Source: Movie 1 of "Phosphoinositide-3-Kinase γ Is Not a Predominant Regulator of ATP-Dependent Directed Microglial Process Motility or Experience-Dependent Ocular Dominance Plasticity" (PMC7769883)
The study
The authors use drugs and knock-out mice to ask which signals downstream of the microglial ATP/ADP receptor P2Y12 matter for how microglia move their processes, in mouse brain slices and in vivo.

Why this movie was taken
It tests PI3K activity as a whole, before any single isoform. Acute cortical slices from Cx3cr1-EGFP/+ mice, with microglia in green, are filmed by two-photon microscopy as maximum projections. Labels in the frames name the condition: control (0.1% DMSO vehicle) or wortmannin (5 µM, a pan-PI3K inhibitor, given 10 min before and during imaging). The challenge is either a puff of 1 mM ATP from a glass pipette, whose solution also holds a rhodamine dye that can leak into the view, or a focal laser injury, which leaves a bright, round autofluorescent core. Clips appear to play one after another; their exact order is unsure. One frame per 1 min, for about 30 min per clip; the clock appears to read min:s. Scale bar 20 µm.

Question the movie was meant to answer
How do microglial processes behave after focal ATP or laser injury, and does wortmannin make any difference?

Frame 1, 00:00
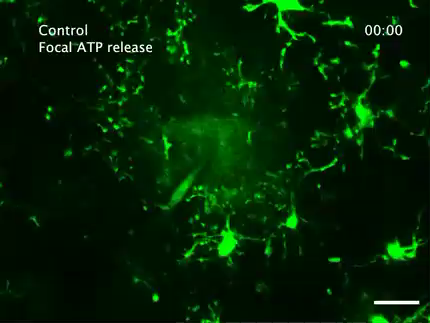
Microglia, the resident immune cells of the cortex, hold fairly fixed cell bodies while their fine processes continually sample the surrounding tissue. Because EGFP is expressed from the Cx3cr1 locus and fills the cytoplasm, it shows the shape of each cell but not receptor or PI3K activity. From other work, ATP escaping from damaged cells is partly broken down to ADP by ectonucleotidases; ADP activates the Gi-coupled receptor P2Y12, and processes steer up the nucleotide gradient, driven by actin remodelling. PI3K, which makes the membrane lipid PIP3, is a candidate link between receptor and cytoskeleton. Wortmannin will test that link; this vehicle-treated slice shows the response with PI3K uninhibited.

At time zero, the microglia are still spread through the tissue, with several bright somata surrounding a central zone that holds few processes. The diffuse glow there is probably puffed dye leaking into the view, and the straight, soma-less rod pointing into it from the lower left is probably the pipette shaft; a similar rod lies at the same angle in the study's other ATP slices. Processes extend in several directions, including sideways and away from the centre, and many appear as short pieces where arbors pass in and out of the imaged depth. Two somata below the glow already send a branch toward it, but one frame cannot distinguish attraction from resting arrangement. No convergence is established yet, so this serves as the baseline.

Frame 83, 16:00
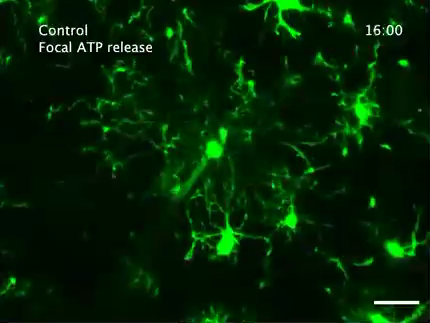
Microglia have sent their processes up the nucleotide gradient to the release site, while their somata stay put: this is branch chemotaxis, not cell migration. The diffuse glow is gone by 01:00, as expected of a dispersing puff, yet convergence continues for about twelve more minutes, so brief ATP exposure probably starts a more lasting response.

Tips from several cells advance together. Those from the two lower cells line up in an arc by 05:00 and move inward at a steady 1.5 µm/min or so; the arc thickens by 07:00 and curls into an incomplete ring by 09:00–10:00 as tips arrive from the sides. Its flanks then close faster than the lower front had moved: the ring is still roughly 30 µm wide at 11:00 and a 9 µm ball by 13:00. Because no soma moved there, the ball is probably packed process endings full of EGFP. By 16:00 it is slightly tighter, and thin shafts run from it toward the lower soma, consistent with actin-driven extension from anchored cell bodies. The thicker straight strand at its lower left lies on the pipette's axis and is probably not a process bundle. This shows the vehicle slice responds strongly, but not yet that PI3K is required.

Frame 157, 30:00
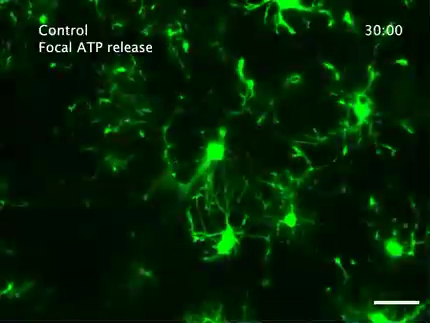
The microglia have gone from converging to holding: their process endings stay packed at the release site for another 14 minutes, and the ball remains about 8 µm across, only slightly more angular. Arrival and compaction therefore essentially finished by 16:00. From other work, a puff's nucleotides should disperse and be degraded well before now, so the aggregate probably persists through adhesion between endings or locally renewed signals, neither of which is visible here.

The connections still remodel. The fine shafts from the lower soma thin after 26:00, while the thick strand at the ball's lower left persists; it has lain on the same line since before any process arrived, so it is probably the pipette shaft, perhaps with some processes along it, rather than a bundle that carried the response. Sparse fragments around the ball also decline, fitting withdrawal or incorporation, though loss of signal or focus could contribute. Somata stay anchored. From 23:00, the upper-right cell shows a small EGFP-free hollow, possibly a vacuole or process loop. The vehicle benchmark is thus rapid convergence followed by stable clustering.

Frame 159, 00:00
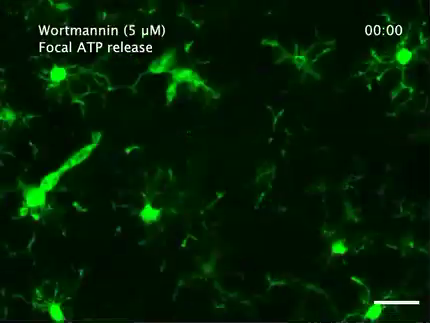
This is a different slice, now with PI3K blocked, so nothing here developed from the control ball. Wortmannin binds covalently in the kinase's ATP pocket, so after 10 minutes PIP3 production should be low, though EGFP cannot confirm this. At 5 µM it can also hit other kinases, including Vps34 and myosin light chain kinase, so any deficit would not point only to P2Y12-driven PI3K.

The microglia still have spaced somata and branched processes, most clearly at the upper right, so the pretreatment has not collapsed their arbors outright. One cell on the left has a thick, mottled trunk roughly 35 µm long that starts from a soma and lies well away from the centre, so it is not the pipette; it and another cell near the top with broad arms may lie along capillaries or be perivascular macrophages, which also express Cx3cr1, rather than show a drug effect. Only a very faint haze over the central gap, far dimmer than the vehicle glow, may mark the puff, so equal ATP delivery cannot be assumed. The gap is about 40 µm wide, with no ring or cluster. The test is whether tips now converge within about 13 minutes, as they did in vehicle.

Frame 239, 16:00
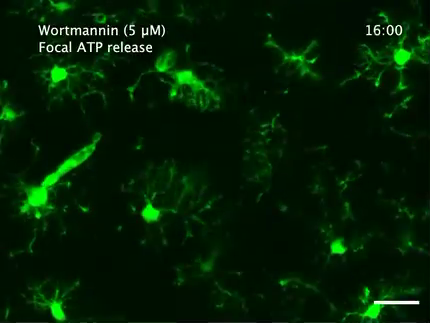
With PI3K blocked, the microglia still remodel their processes but converge only feebly. By 16:00, three minutes after the vehicle slice had closed its ball, no ring or ball exists, and the central zone has narrowed only from about 40 to 31 µm, each edge creeping inward at roughly 0.3 µm/min against 1.5 µm/min for the vehicle front. The processes are not frozen, however. The cell below and left of that zone fills out a sparse spray of fine branches on its facing side, thickening from 01:00 to 16:00. Scattered pieces on the zone's right side become a loose mesh by 08:00, and the broad arm of the top cell frays into a fine fringe from about 08:00 to 16:00, making a purely static perivascular cell less likely there.

Because this growth borders the open zone on several sides, and the faint haze over that zone vanishes by 01:00 as dispersing dye should, the cells probably do sense a puff delivered there; the deficit may lie in fast, coordinated extension. Actin assembly evidently continues. Residual PI3K activity or slower signalling could explain the partial response, but a weaker puff cannot be excluded in one slice. Somata stay anchored and arbors largely intact, arguing against general toxicity.

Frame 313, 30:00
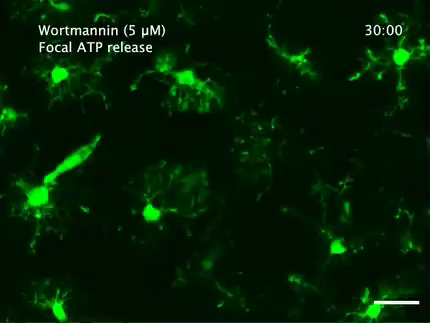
With PI3K blocked, the microglia still fall short of the target: their processes keep reshaping but form no ring or ball at 30:00, more than twice the time the vehicle slice needed. The open zone only narrows further, from about 31 to 26 µm, so inward movement is very slow rather than merely late. The top cell's fringe coarsens into strands with blunt ends, clearest from 26:00, yet hardly advances, and the lower-left cell's spray fluctuates without growing past its earlier edge. The loose mesh on the right contributes most, shifting inward by 3–4 µm, mainly after 26:00, while breaking into separate dots.

Tips thus probably still detect nucleotide and assemble actin but cannot sustain fast directed extension; low PIP3 may weaken recruitment of Rac activators at the leading edge. By now the gradient has probably faded, leaving little to guide a late recovery. Somata stay anchored, but the small cell at the upper right loses an arm and its neighbour's arbor becomes sparser, through some simplification or a drift in focus. Wortmannin's off-targets and weaker ATP delivery remain alternatives.

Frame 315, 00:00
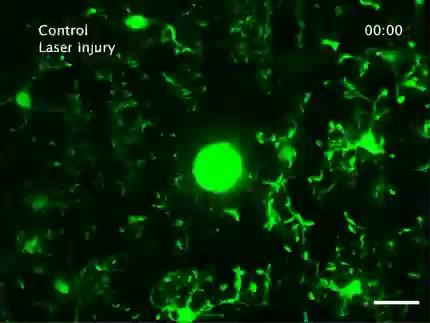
This is another vehicle slice with PI3K active, so nothing here continues from the wortmannin clip. The danger signal now comes from the tissue: from other work, laser-ruptured cells spill ATP along with other contents, and the lesion may keep leaking, making a less defined but probably longer-lasting source than a puff. The solid, roughly 22 µm disc is the autofluorescent injured core, not a ball of microglial endings, so a response must be judged by EGFP-filled processes around it.

At time zero, microglia have not enclosed the damage. Most bright somata lie about 65 µm or more from its centre, and a dark margin holding few processes surrounds the core. Branch pieces approach to about 10 µm on the right and below, while the left side is sparser. The lower cell already has a long branch bending toward the lesion, but that may be its resting shape. The test is whether tips now close around the core.

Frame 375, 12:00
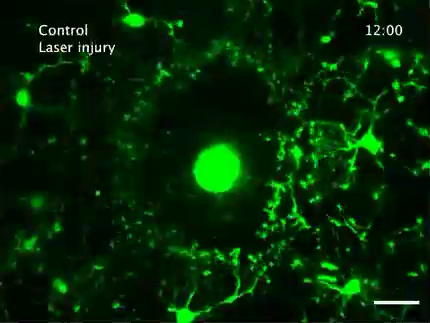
Microglia are turning their scattered, sampling arbors into a common front facing the injury, but have not reached it. The lower cell shows this best: its looping side branches give way, mainly after 06:00, to straighter shafts with beaded tips, now lined up roughly 10 µm closer to the lesion. By 09:00 the right-hand cell sends a fan of fine parallel processes inward, and tips gather into a loose arc above the core from about 08:00. With somata fixed, shedding side branches while extending lesion-facing ones probably lets anchored cells redirect membrane and actin up the nucleotide gradient.

The innermost tissue meanwhile empties: the piece below the core fades within about 4 minutes, and the right-hand branch nearing the core weakens by 10:00. Laser damage, withdrawal or bleaching could explain this. The broken ring still encloses an open zone of about 60 by 80 µm, whereas the ATP vehicle slice had nearly closed by now, so reaching this lesion takes longer, perhaps because the front starts farther away.

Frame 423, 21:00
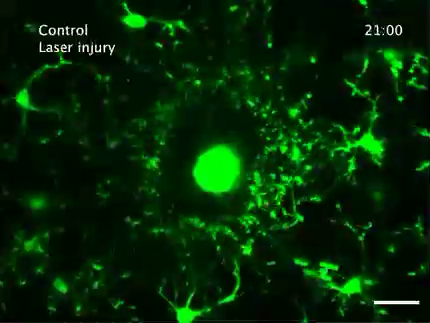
The microglia now close in on the injury together: by 16:00 their process tips form an almost complete ring, which then tightens from every side. The open zone shrinks from roughly 60 by 80 µm to about 40 by 55 µm. The lower front moves about 4 µm by 16:00 and 8 µm more by 21:00, and the right-hand tips come within about 5 µm of the core. Processes are thus re-entering tissue that emptied earlier, so the damaged zone is not a lasting barrier to them.

Somata stay anchored while EGFP-filled material shifts outward. The right-hand cell's fine fan disappears, leaving short stubs beside a denser mesh near the core, and the lower cell loses its rightmost branch by 19:00. Cytoplasm probably moves into the advancing tips along shafts now too thin to see, though retraction or focus change could contribute. Several cells advancing at once fits a persistent, shared gradient, perhaps renewed by the lesion or by relayed ATP, which EGFP cannot show. The core is not yet enclosed.

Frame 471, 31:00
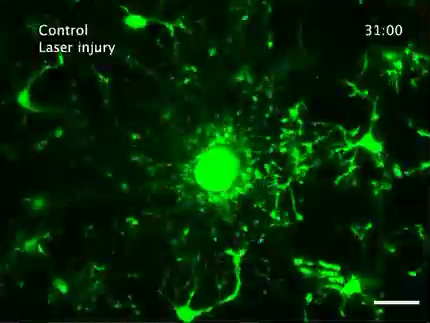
Microglia now enclose the injury: their process endings first reach the core on every side at about 28:00 and by 31:00 form a granular collar around it, probably screening healthy tissue from the lesion and concentrating contact where debris lies. The core itself does not grow, so the collar is more likely EGFP-filled endings than spreading autofluorescence. The right front leads, the lower front closes its roughly 13 µm gap at about 1.5 µm/min, and the upper and left sides are last to pack against the core, from 27:00 onward. Continued advance this late supports a persistent signal.

Somata stay anchored while material shifts inward. Faint fine shafts rise from the lower cell toward the front around 23:00–27:00, supporting the idea of thin supply routes, though its thick branch ends bluntly well short of the core. The right-hand mesh thins, leaving a few strands, so not every process joins. First contact all round took about 28 minutes, versus 13 for the ATP ball, yet the lower fronts moved at about the same speed in both slices, so a later start and longer path probably explain the difference. This sets the laser benchmark for wortmannin.

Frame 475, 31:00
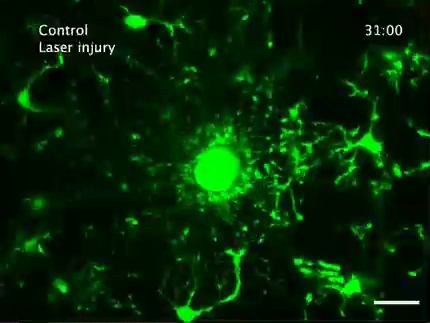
The microglia show no new behaviour here: the clock stays at 31:00 and every process and soma is unchanged, so this is the same time point held on screen. Unlike the 14-minute hold of the ATP ball, it cannot show whether the collar around the injury is stable.

The held view does show that the collar is uneven, with process endings packed more densely above and on the lower right of the core than on its left, and many granules on the right still lie outside it. Since the upper and left sides were still packing in after 27:00, enclosure was probably not finished. The wortmannin test is therefore whether endings reach the core from all sides by 31:00, not whether they form a compact shell.

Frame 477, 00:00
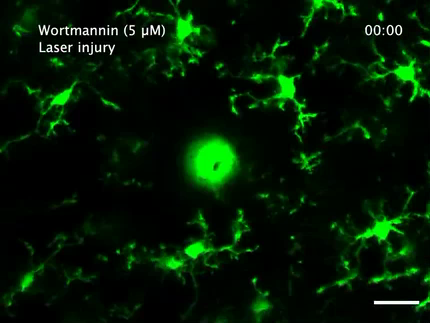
This is another PI3K-blocked slice, so nothing here developed from the control collar. The laser test removes one doubt left by the wortmannin puff: the danger source is now visible, and its autofluorescent core, about 20 µm across, is close to the control lesion's 22 µm. Similar core size does not guarantee equal ATP release, however.

Microglia still carry many-branched arbors around spaced somata, again showing that pretreatment has not collapsed them. They are also well placed to respond: the nearest somata, below and to the upper right, lie about 40–45 µm from the lesion centre, closer than most control cells. Their nearest branches end roughly 11–13 µm from the core, while the left side is sparser. The lower cell's two upright branches already point toward the lesion, but one frame cannot separate attraction from resting shape.

No front or collar exists yet, and the core's soft halo should not be mistaken for one. A failure to enclose it by 31:00 could not be blamed on distance.

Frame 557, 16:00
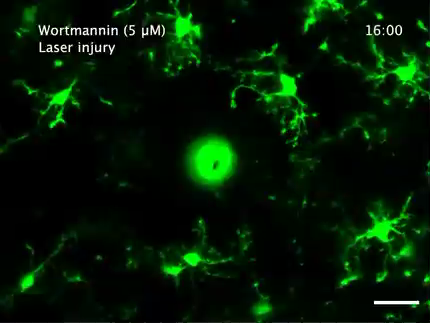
With PI3K blocked, the microglia respond locally but build no common front: at 16:00, when the vehicle cells had formed an almost complete ring, tissue around this core is still open. The upper-right cell is the clearest responder. From about 08:00 its lesion-facing branch grows a fringe of fine, beaded tips, gaining roughly 6 µm but stopping more than 20 µm short. The top cell's facing fringe also grows denser without advancing. Some cells thus probably sense the injury and assemble actin, as after the ATP puff.

The lower cell, despite its favourable position, sends nothing inward. Its two upright branches thin and end slightly farther away, but its soma and neighbour also shift about 4 µm outward, so tissue displacement may explain much of that retreat. Nearby process pieces fade gradually while somata stay bright, suggesting withdrawal or focus change more than bleaching. Vehicle tissue emptied too, but there processes were re-entering by this time.

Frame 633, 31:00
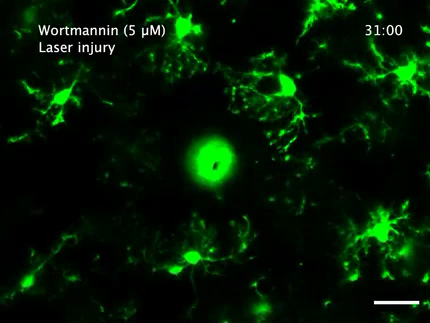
With PI3K blocked, the microglia mount a late, partial response but do not enclose the injury: at 31:00, when vehicle endings surrounded the core, no front or collar exists. The upper-right cell fills the gap between its two lesion-facing branches with a fan of fine, beaded processes, beginning as a hazy patch beneath the soma around 20:00 and separating into roughly parallel strands by 31:00. Its lower fringe gains about 7 µm, roughly 0.5 µm/min against 1.5 µm/min for the vehicle front, and still ends some 16 µm from the core. The top cell's fringe widens, advancing only a few micrometres.

The lower cell, which had sent nothing inward by 16:00, joins late: after about 20:00–23:00 its upright branches regrow as fine sprays, ending roughly 12 µm short, no closer than where they began. Tips thus still detect direction and assemble actin, probably because the lesion keeps signalling, whereas the puff's gradient faded. PI3K activity may therefore support the speed and coordination of advance more than sensing itself. Residual kinase activity, wortmannin's off-targets or weaker nucleotide release remain alternatives.

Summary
Microglia respond to local danger by redirecting fine processes while their somata stay anchored. From other work, ATP, partly converted to ADP, activates P2Y12 and steers actin-driven extension; PI3K may link receptor to cytoskeleton.

In the vehicle slice, processes from several cells converge on puffed ATP, forming an arc by 05:00, an incomplete ring by 09:00–10:00 and an 8–9 µm ball by 13:00 that persists to 30:00. With wortmannin, branches fray and reshape, but the open zone only narrows from about 40 to 26 µm, and no ring or ball forms by 30:00.

Around the laser lesion, vehicle microglia align a front by 12:00, nearly complete the ring by 16:00 and first surround the core at about 28:00, with an uneven collar by 31:00. Lower fronts advance at about 1.5 µm/min in both vehicle slices. With wortmannin, cells grow lesion-facing fringes, fans and late sprays, mainly after 20:00, at 0.5 µm/min or less, yet end about 12–16 µm short. PI3K activity is thus probably needed for fast, coordinated advance more than for sensing or local branch growth.

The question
Processes converge on both challenges in vehicle, and wortmannin makes a clear difference: collective convergence fails, though slow, partly directed growth remains. The strongest evidence is the ATP ball at 13:00–30:00 against the open zone at 30:00, and the laser collar at 31:00 against the bare core at 31:00. The laser pair is more secure because the lesion is visible and cells near the wortmannin lesion were well placed at 00:00, whereas the wortmannin puff left only a very faint haze, so its ATP dose may have been lower.

The movie answers the behavioural question clearly for these examples, but the mechanism only partly. Each condition is one slice, wortmannin has off-targets, and neither PIP3 nor nucleotide release is shown. Control slices in the study's other movies vary too: one forms its ATP ball by 11:00 while another still has an open ring at 15:00, and one laser collar is looser at 30:00. All nevertheless gather endings at the target by 30:00, unlike the wortmannin slices here.

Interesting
1. PI3K-blocked microglia grow dense, fine fans toward the lesion without reaching it (08:00–31:00). Branch initiation and fast extension may use different signals. The growth is clear; the interpretation is moderately likely. Image a PIP3 sensor and F-actin in single tips, and repeat with a structurally unrelated PI3K inhibitor.

2. Tissue around the vehicle laser core loses EGFP-filled pieces by 12:00, before processes re-enter. Microglia may withdraw briefly before advancing, or the laser may destroy or bleach the pieces. I am fairly sure of the emptying, unsure of the cause. Follow individual branches at second-scale intervals with a second, bleach-resistant label.

3. After a steady approach, the ATP ring closes abruptly, from about 30 to 9 µm wide between 11:00 and 13:00. Meeting tips may adhere or relay ATP, speeding the last step. The quick closure is visible; cooperation is a guess from one slice. Measure tip speed against spacing, add an extracellular ATP sensor, and block adhesion or ATP release after the ring forms.

